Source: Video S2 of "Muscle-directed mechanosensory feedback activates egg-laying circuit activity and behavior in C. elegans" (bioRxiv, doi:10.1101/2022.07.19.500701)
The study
The authors inject buffer into the gonad of immobilised adult C. elegans hermaphrodites to mimic the pressure and stretch of egg accumulation, and record calcium in cells of the egg-laying circuit.

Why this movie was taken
It compares a control worm (top, 0.1% DMSO) with a worm exposed to 25 µM nemadipine, a blocker of L-type voltage-gated calcium channels (bottom). Both express GCaMP5 (calcium-sensitive) and mCherry (reference) in the vulval muscles (vm). The GCaMP5/mCherry ratio is colour-coded (blue low, red high calcium) and laid over brightfield; the insets at right are zoomed views of the vulval muscles. A needle enters the gonad from the dorsal side. The red trace is the vm calcium response and the white horizontal bar marks the 3 s injection pulse. White arrowheads are added by the authors to point out a location in the nemadipine inset. Recordings were acquired at 20 frames per second; playback speed is not stated, and no clock or scale bar is visible in the frames supplied.

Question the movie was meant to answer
How does vulval muscle calcium behave before, during and after injection, with and without nemadipine, and where in the muscles?

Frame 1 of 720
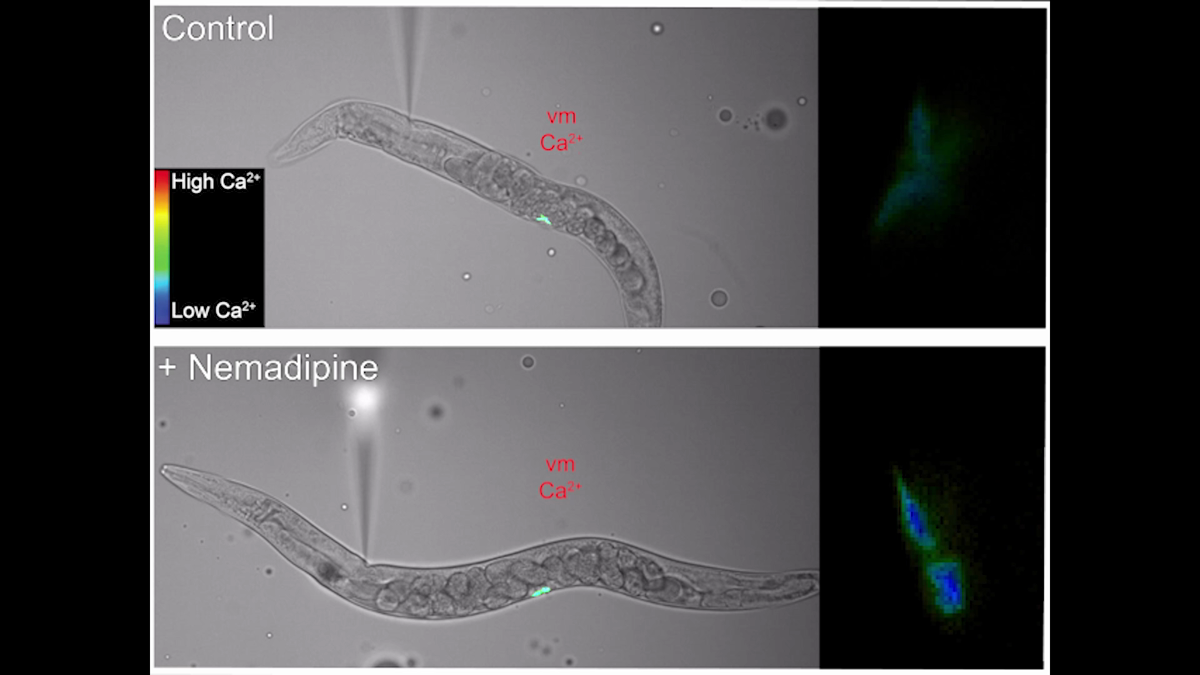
The vulval muscles of both worms are at rest, with calcium near the low end of the GCaMP5/mCherry scale and no injection under way. These muscles sit on the ventral side at mid-body, beneath a uterus holding rows of eggs. From other work, anterior and posterior sets of vm1 and vm2 cells pull the vulva open. Isolated vm1 activity gives weak twitches, while coordinated vm1 and vm2 contraction expels eggs. HSN and VC neurons modulate their excitability, and egg accumulation promotes activity. Depolarisation opens L-type channels (EGL-19 in worms), and the calcium that enters helps drive contraction.

Here a needle in each gonad will substitute for accumulating eggs by raising internal pressure. Nemadipine then tests whether the muscle response to that load needs L-type channels, or whether some calcium can still rise by another route.

In the control inset, two muscle arms converge toward the vulva at a uniformly low ratio. In the treated worm, two compact muscle regions have low-ratio centres; their slightly higher rims may be weak-signal pixels at the edges rather than local calcium. The treated uterus is packed with eggs, as reduced laying would predict, but the control also holds many, so one animal of each cannot show this.

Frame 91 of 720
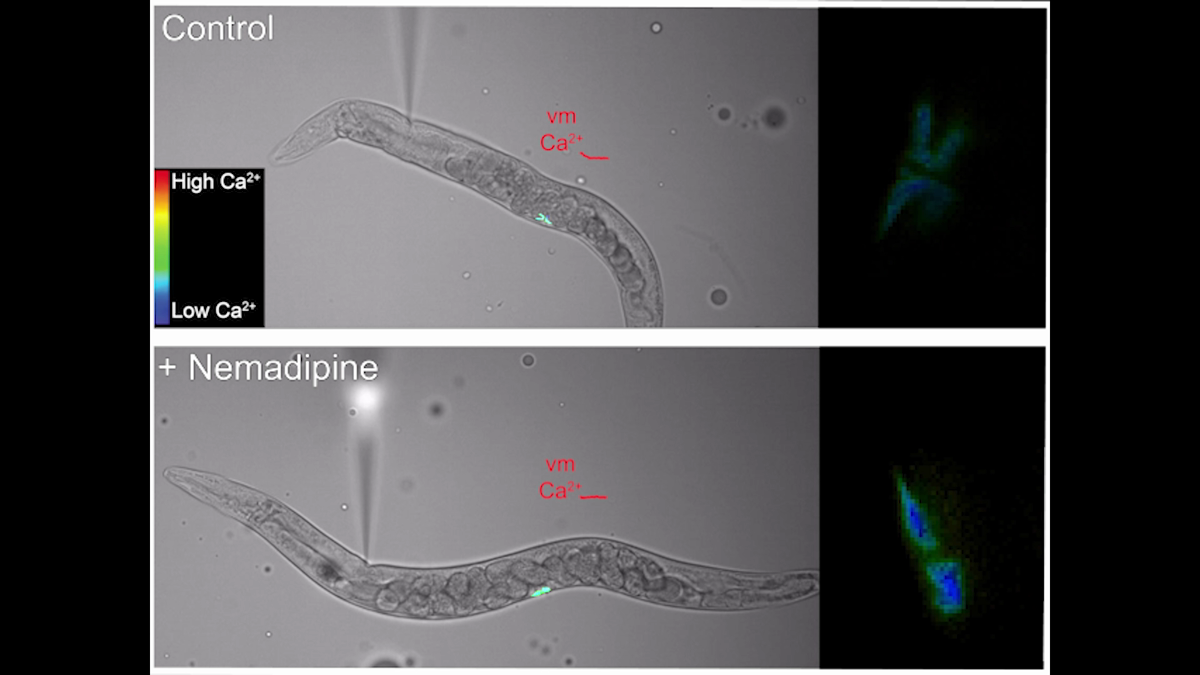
The vulval muscles of both worms stay mostly quiet before injection, but the nemadipine-treated muscles fire one small local calcium transient without any imposed stretch. About 2 s into the recording the ratio jumps where the two sets meet, within about 0.1 s, then falls halfway in about 0.6 s. The muscle bodies stay at the bottom of the GCaMP5/mCherry scale and do not shift, and the trace stays flat. The abrupt rise and slower fall look like a real, spontaneous event rather than edge noise. Some calcium activity at the vulval ends can therefore occur at rest despite the drug, so later local events cannot all be assumed to be stretch-triggered.

The control trace dips slightly over the first second and then levels off at the low end. The dip could be the tail of a small spontaneous transient, but it coincides with the muscles sharpening in the inset, so a focus shift could equally have lowered the ratio. The control muscles now resolve into about four arms radiating from the vulva, as expected for anterior and posterior sets. Because the control is also nearly silent, the two flat traces say little yet about L-type block: without a strong depolarising drive, these channels probably contribute little in either animal.

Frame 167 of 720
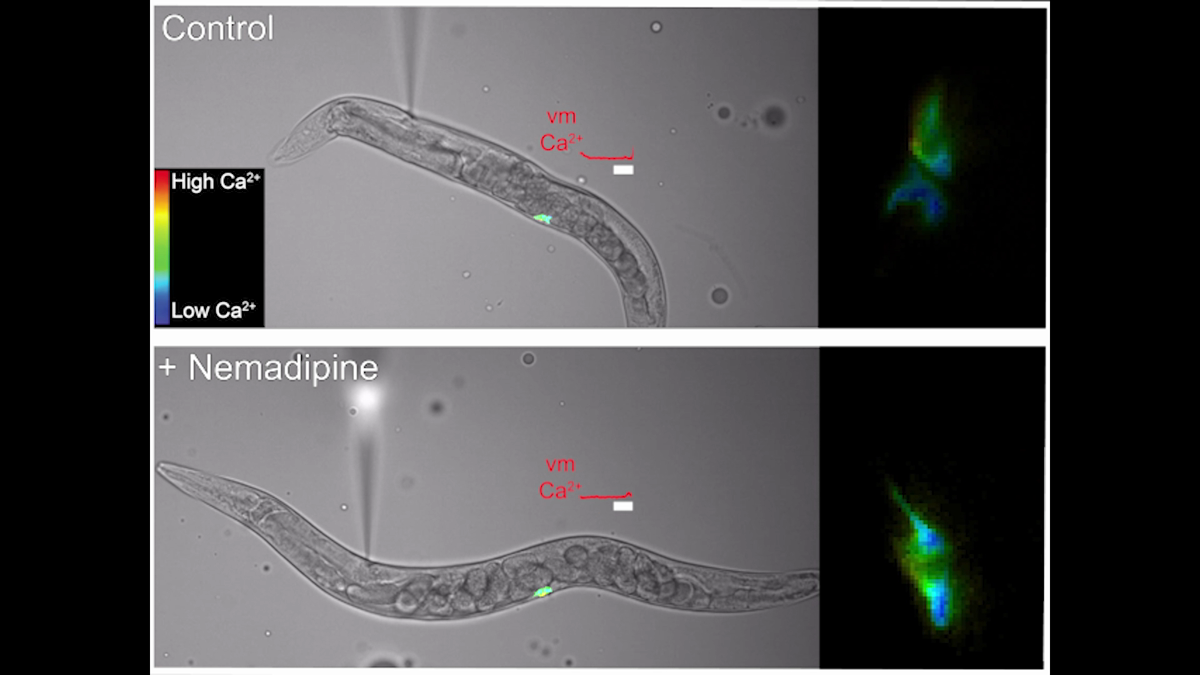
The injection is loading the uterus, and the vulval muscles of both worms begin to respond only when the pulse is roughly half over. Fluid distends the gonad and displaces internal contents from the start, while the muscles initially stay low. Muscle calcium turns up about 1.2–1.5 s after onset in the treated worm and about 1.7 s in the control, so the muscles probably respond once enough stretch reaches mid-body rather than to needle flow itself.

In the control, calcium starts to rise unevenly: one muscle set moves to mid-scale or above while the opposite set stays near baseline. The arms shortened and bunched toward the vulva about half a second before this, while their ratio was still low. Fluid pressure therefore probably deformed the muscles first, and the shortening is not evidence of a twitch. That order, deformation and then calcium, is what a stretch trigger would predict. This is not yet the coordinated activity associated with egg release.

The treated muscles respond too, with a small trace deflection. The ratio is highest where the two sets meet, and both muscle bodies also rise slightly from the bottom of the scale. Some stretch-evoked calcium may persist through incompletely blocked L-type channels, other channels or internal stores, although the muscles also shift here, which could exaggerate it. Neither worm has visibly laid an egg.

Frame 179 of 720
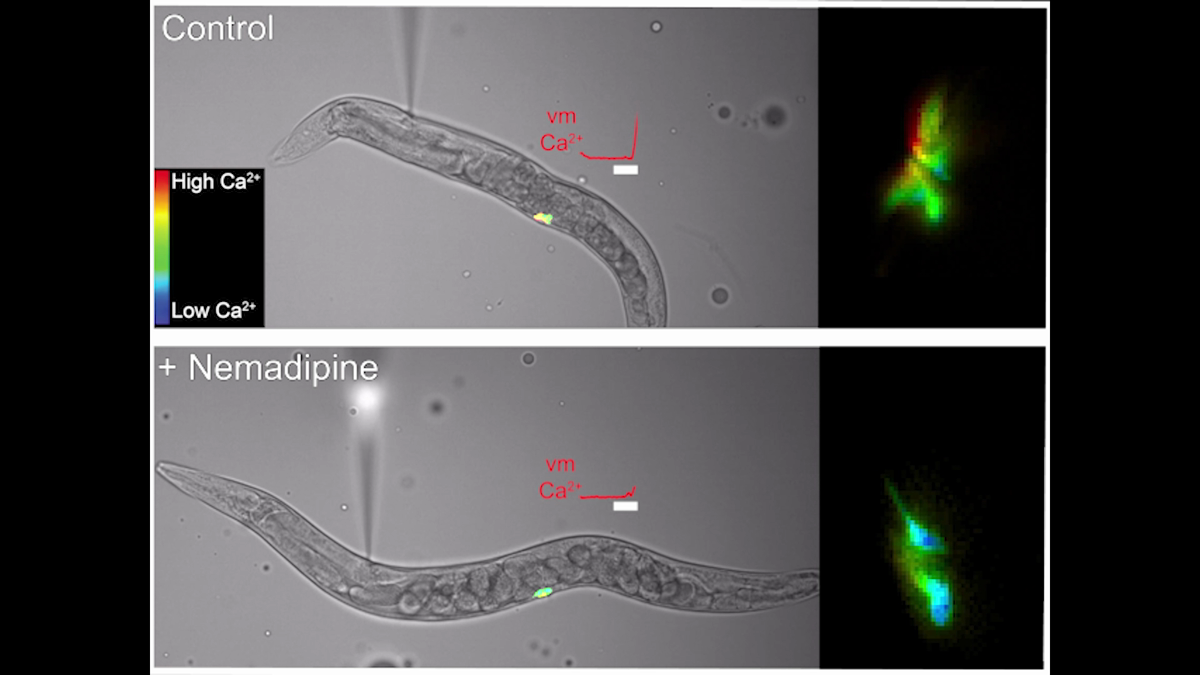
The control muscles are moving from a one-sided response to shared activation while the injection is still on. The set that responded first climbs further, highest along one flank and near the vulva. The opposite set follows about 0.3 s later, first beside the vulval junction and then out along its arms to mid-scale. Excitation has probably crossed the vulva through electrical coupling between vulval muscles (known from other work) or shared HSN/VC drive, with L-type channel opening amplifying it. Unequal stretch reaching the two sets could also produce this delay. The trace turns nearly vertical only now.

The nemadipine-treated muscles respond differently: both sets rise together but only slightly. Their bodies climb from the bottom of the scale to roughly a fifth of it, the higher ratio stays where the sets meet, and the trace steps up to about a quarter of the control height at this moment, if the scales match. The whole muscle therefore does respond to the load under the drug, weakly and without the steep climb. This fits a residual trigger reaching both sets while the regenerative step is missing; muscle shifting during the pulse could account for part of the small rise. Neither worm has visibly laid an egg.

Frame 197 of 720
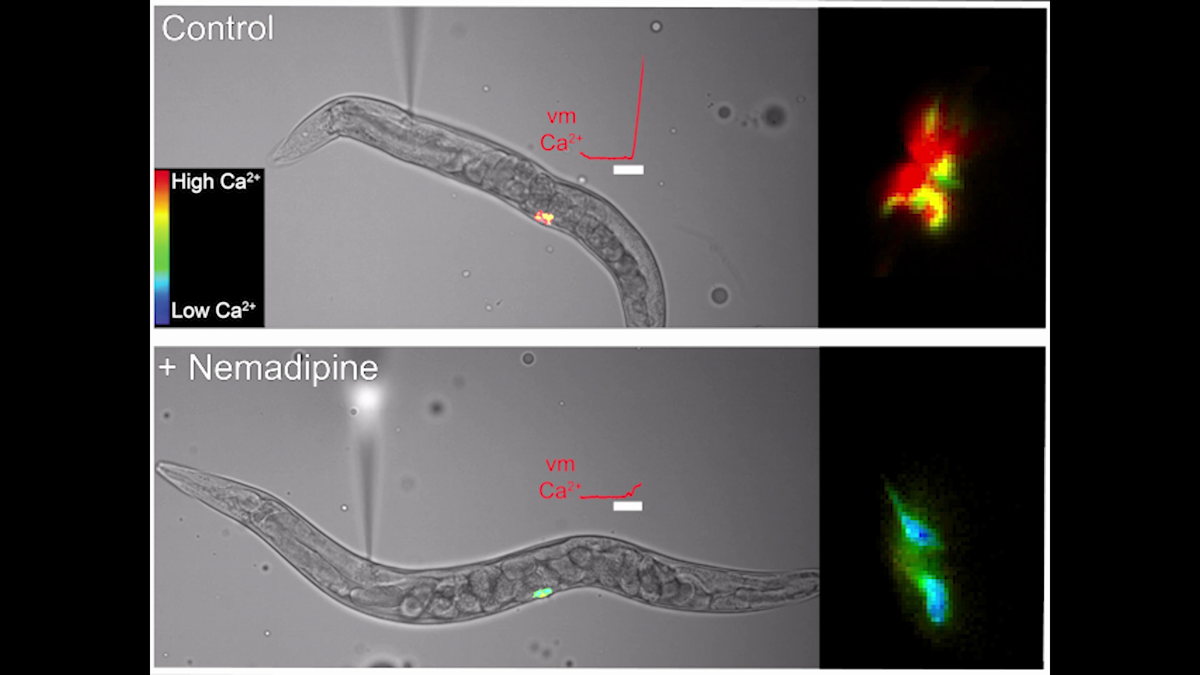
The control muscles gain calcium steeply through the last part of the fluid pulse, which has only just ended. Their trace more than doubles in height in about 0.75 s and has not yet peaked. Nearly all of this rise happens while fluid is still entering, so it cannot yet show whether the response outlasts the flow. The ratio saturates first around the vulval junction and along the leading flank, then the opposite set climbs above mid-scale; one patch beside the vulva lags. This fits L-type channels amplifying shared depolarisation, though continued loading could also drive the climb. The arms barely shorten further and no egg emerges, so high calcium alone has not yet opened the vulva.

The nemadipine-treated muscles hold their small step, now only about an eighth of the control height if the traces share a scale: the control keeps climbing and the treated response has stalled. Both treated muscle bodies stay slightly above rest but in the lowest fifth of the scale. The higher ratio lies between the sets and along the margins, where weak-signal pixels remain a concern.

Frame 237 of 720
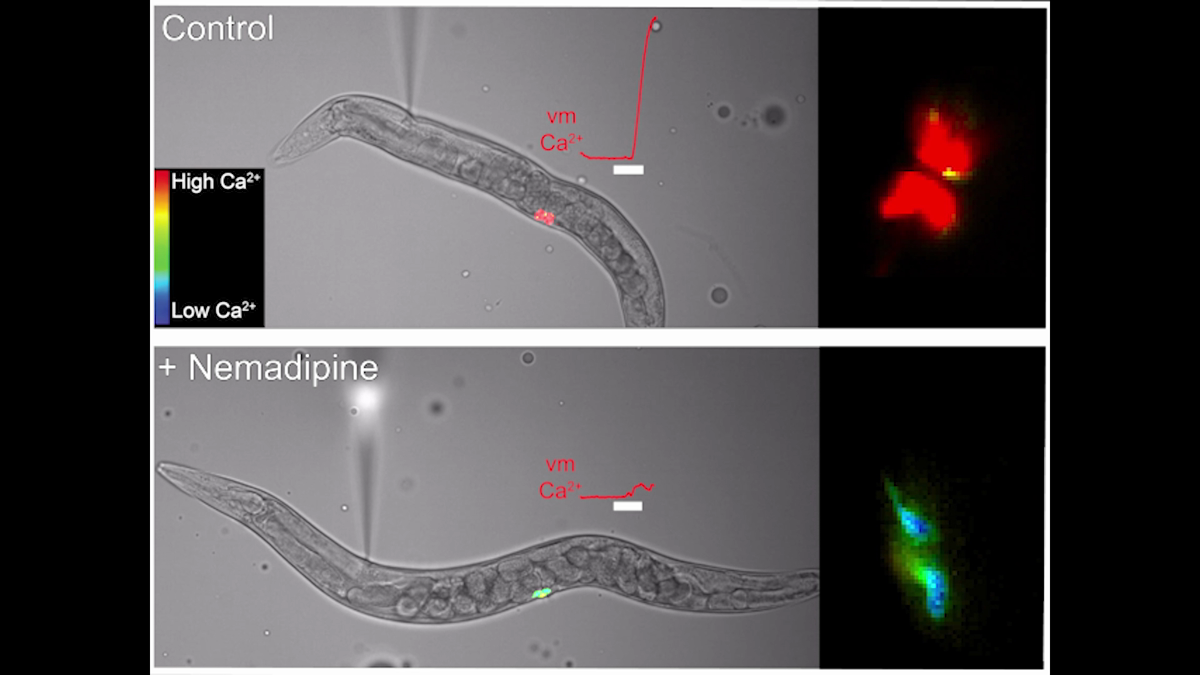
The control muscles reach full, shared activation and their calcium rise begins to level off. The trace climbs about 40% further over roughly 1.7 s and then bends over, all after the pulse has ended, so the response now outlasts the flow and is sustained by the muscles and their circuit or by stretch that remains in the uterus. The lagging set fills in until both sets sit at the top of the GCaMP5/mCherry scale, apart from a thin strip beside the vulva. Slowing probably means channel inactivation, potassium currents and calcium clearance are catching up with L-type entry, though the map's saturation hides regional differences. The gap seen between the sets at rest, bridged during the rise, reappears, and the sets now sit slightly farther apart than before injection. This would fit contraction away from the vulva, but tissue shift could contribute, and no egg emerges.

The nemadipine-treated muscles produce a brief local transient at one vulval tip instead of building further. About 1.2 s after the pulse the ratio there rises in about 0.3 s, falls halfway within about 0.5 s and is largely gone now, leaving only a small bump on the trace. Its abrupt onset with little change in muscle shape makes a real calcium signal at the vulval end more plausible than edge noise alone.

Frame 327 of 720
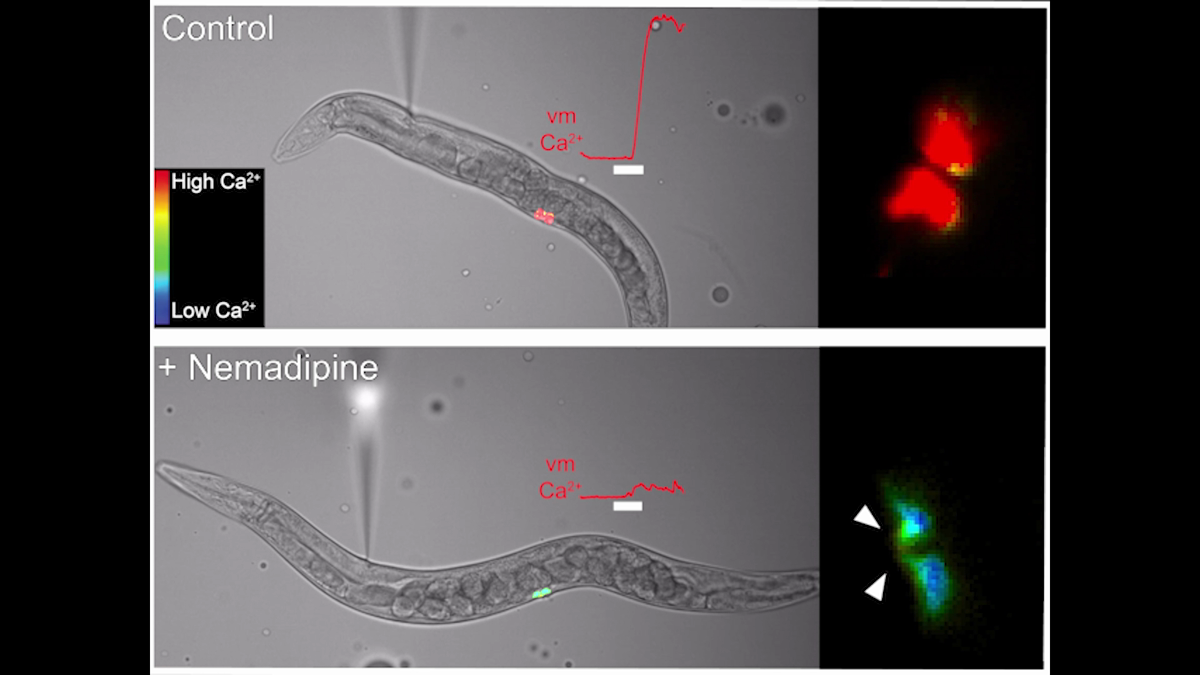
The nemadipine-treated muscles fire a burst of calcium transients confined to their vulval ends, where the arrowheads point. After a weak rise in one tip, the facing tips of both sets climb together in about 0.3 s from low-to-mid ratio to near the top of the scale. One tip then subsides steadily, while the other dips and fires again about 0.7 s later; both are nearly back down within about 1.4 s of the first peak. The bodies stay in the lowest fifth of the scale, so the trace makes only a small spike. In other work, calcium during weak twitches is most pronounced at the ventral tips of vm1 [PMC5142809], so these may be twitch-like vm1 events. Near-simultaneous onset suggests a shared drive for the first event, whereas the second firing of one tip suggests local excitability. Without full L-type conductance the signal probably cannot spread; residual L-type current, other channels or store release could supply it.

The control muscles hold a plateau for about 2.5 s, then dip by about 10% and partly recover, with slight cooling beside the vulva. Sustained uterine stretch probably maintains it, but no egg emerges.

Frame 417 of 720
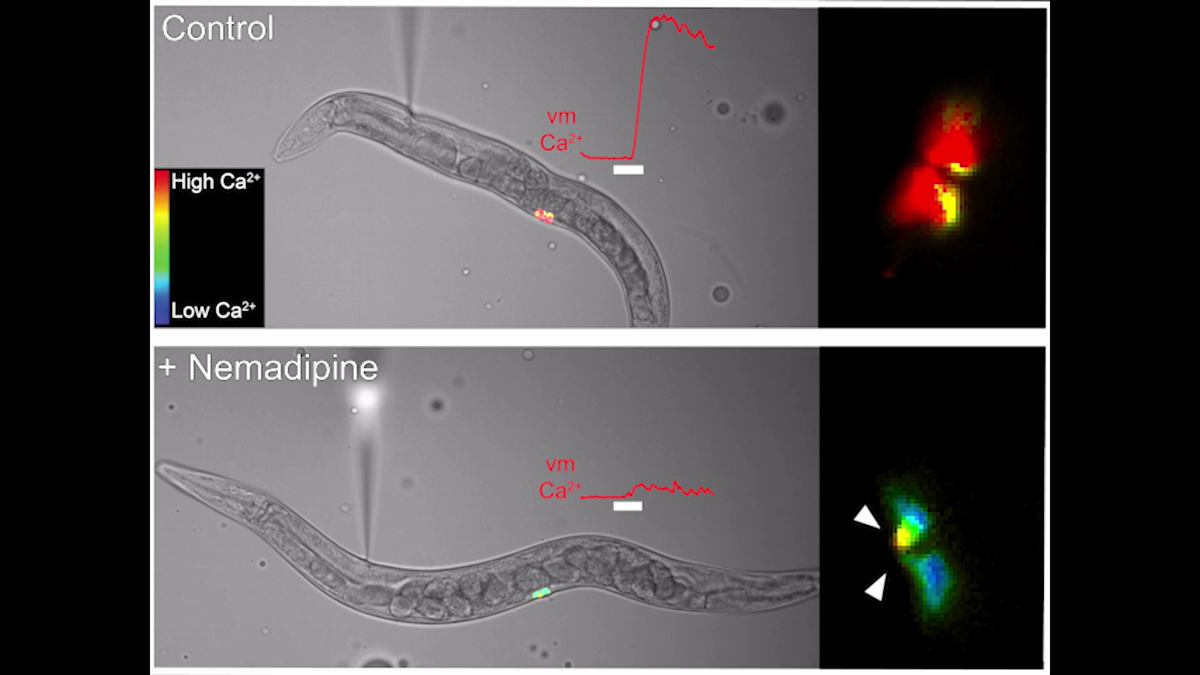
The nemadipine-treated muscles now produce repeated local calcium transients, about once a second, that can occur in one set at a time, so a drive shared by both sets is not required for each one. One set's vulval tip rises near the top of the scale and falls halfway in about half a second. The opposite tip fires about 1.2 s later, with a rise across the junction following by about 0.25 s, and then fires twice more at intervals of about 1 s with little or no partner; the last is at its peak now. The bodies and far ends stay low and the trace barely ripples. Local excitability probably survives the block, perhaps as twitch-like vm1 events, through residual L-type current, other channels or stores, while spread along the cells and usually across the vulva fails. The worm's body bends are largely prevented by immobilisation, so locomotor phasing is unlikely to set this rhythm.

The control muscles enter a slow decline, reaching roughly 20% below peak over nearly 4 s. The ratio falls first beside the vulva and along one flank, with the rest still saturated. Fading stretch, channel inactivation or calcium clearance could explain this. Neither worm visibly lays an egg.

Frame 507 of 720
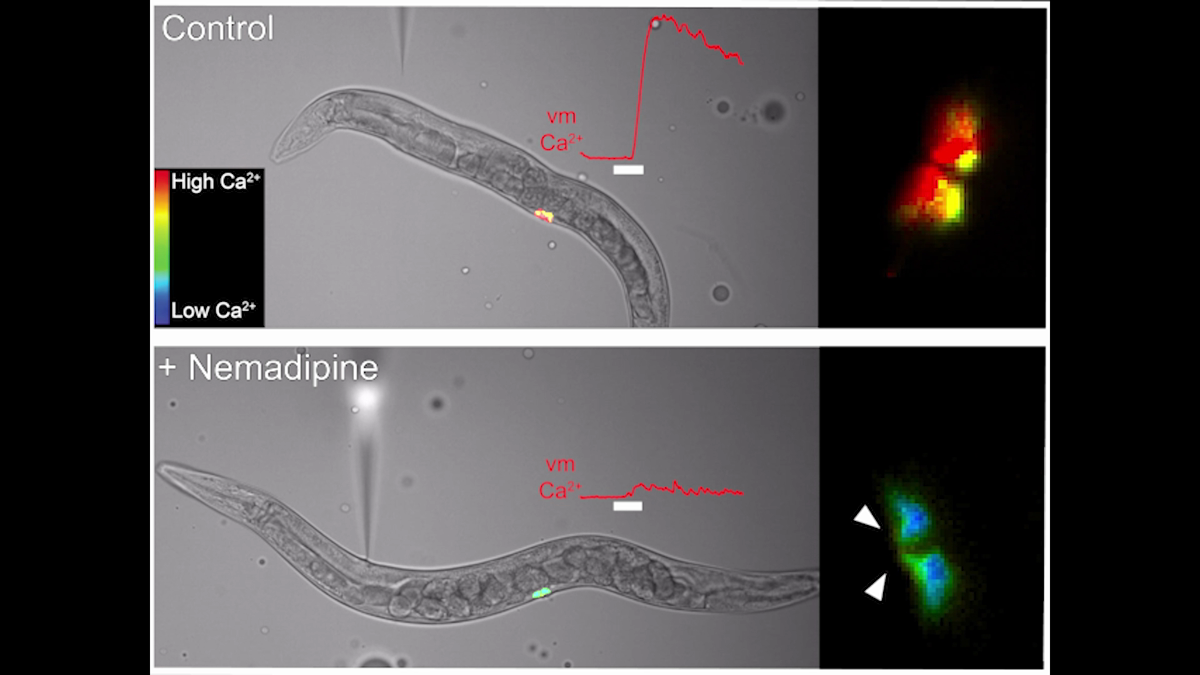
The control muscles keep losing calcium gradually, to about a third below peak after nearly 4 s more, so shared activation is winding down without a sharp shut-off. The lower-ratio flank widens beside the vulva, and the far ends begin to cool, while the vulval-facing parts of both sets stay near saturation. Calcium clearance, channel inactivation or easing stretch could each explain this. The needle leaves the control worm only near the end, after the decline was established, so withdrawal did not start it; any fluid loss through the puncture could affect what follows, and the treated worm still holds its needle.

The nemadipine-treated muscles continue their local activity, now led by the other set. As one vulval tip fades, the opposite tip rises to near the top of the scale and falls halfway in about 0.4 s. About 0.7 s after that peak the first tip makes only a weak rise, and 0.8 s later the stronger tip fires again, nearly as high as before. The sets therefore do not simply take turns at equal strength: one site can dominate for a while. The bodies and far ends stay low and the trace remains slightly above baseline, consistent with persisting local excitability without spread. Neither worm visibly lays an egg.

